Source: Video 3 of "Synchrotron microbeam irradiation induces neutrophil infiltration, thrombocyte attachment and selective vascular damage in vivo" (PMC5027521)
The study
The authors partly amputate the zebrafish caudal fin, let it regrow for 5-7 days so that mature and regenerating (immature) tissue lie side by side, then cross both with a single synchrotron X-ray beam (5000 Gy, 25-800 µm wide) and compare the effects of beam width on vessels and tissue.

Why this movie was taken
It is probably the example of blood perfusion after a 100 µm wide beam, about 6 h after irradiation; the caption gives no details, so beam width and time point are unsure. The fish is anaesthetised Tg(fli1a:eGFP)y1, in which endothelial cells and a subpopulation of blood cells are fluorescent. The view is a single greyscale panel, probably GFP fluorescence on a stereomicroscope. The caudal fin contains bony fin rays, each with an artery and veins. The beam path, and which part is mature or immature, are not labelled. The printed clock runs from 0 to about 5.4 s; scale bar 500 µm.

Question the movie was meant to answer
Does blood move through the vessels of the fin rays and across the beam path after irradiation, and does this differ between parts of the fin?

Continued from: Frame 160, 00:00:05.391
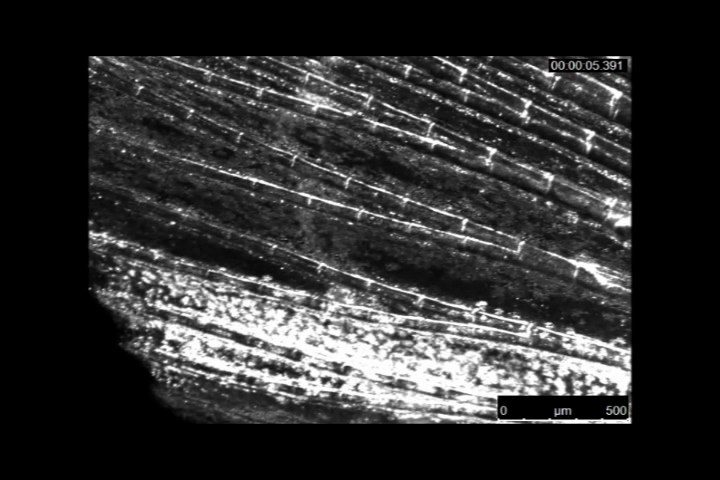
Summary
In a zebrafish tail fin, each bony ray carries an artery inside the bone and a vein along each side (PMC4275597). Here the movement of visible blood cells shows both limbs working. From 0 to 5.39 s, cells in the larger rows moved toward the body, mostly at 30-150 µm/s, while cells in narrow rows within rays moved toward the tip at about 200 µm/s or more; these are probably veins and arteries. Both flows were present on either side of the pale strip and through it. Veins of the lower and middle rays slowed from about 70 to a little over 40 µm/s by 0.98 s and recovered to nearly 60 by 1.67 s; no shared pause appeared. Small branches near the middle fork and between upper rays drained into ray veins. From about 1.96 to 2.26 s the whole fin jerked about 330 µm toward the pigment stripe as one piece, and a second, opposite jerk (about 4.5-4.8 s) recovered roughly two fifths of this. Venous cells kept advancing through both. The cause is unknown: tail twitches, breathing or a disturbed dish all fit.

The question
Yes, blood moves through the ray vessels and across the pale strip, but the strip may not be the beam path. In an upper-ray artery, cells were followed tipward right through it at about 200 µm/s (2.65-3.92 s, and again by 5.10 s). In the veins, cells came back through it at about 90 µm/s in an upper ray (1.96-3.24 s) and 37 µm/s in the lower ray (0.49-3.92 s). No ray showed traffic ending at the strip. In a companion movie of a regenerating fin, by contrast, visible traffic drops abruptly at a line near where the rays step, although a brighter regenerate may hide some of it. Speed differs between parts: veins of the middle and lower rays run at about 30-40 µm/s tipward and 65-95 µm/s on the body side, while upper-ray veins change less. Mature and regenerating parts are unmarked and there is no unirradiated comparison, so this difference cannot be assigned to tissue age or radiation.

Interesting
First, venous speed roughly doubles near the pale strip in the middle and lower rays (0.3-1.7 s and 2.4-4.3 s). Tributaries joining, a narrower channel, or a widened vessel with sluggish flow on the tip side could each explain it. Confidence in the speed change is high, in its cause low; measuring vessel calibre by confocal imaging before and after irradiation would separate them.

Second, one bright spot beside the lower ray stays fixed all movie while blood creeps past. It could be an adherent leukocyte, an arrested blood cell or a pigment cell. Confidence that it is stationary is high; a leukocyte reporter and imaging before irradiation would identify it. The ring-like cluster beside the middle fork is likewise stable, probably resident cells.

Third, the pale strip crosses several rays, yet ray edges and flow continue through it. It could mark the amputation plane, altered tissue along the beam, or scattered light. Confidence in its identity is very low; registering the beam with dosimetric film, imaging the amputation line beforehand, and comparing unirradiated regenerates would distinguish these.

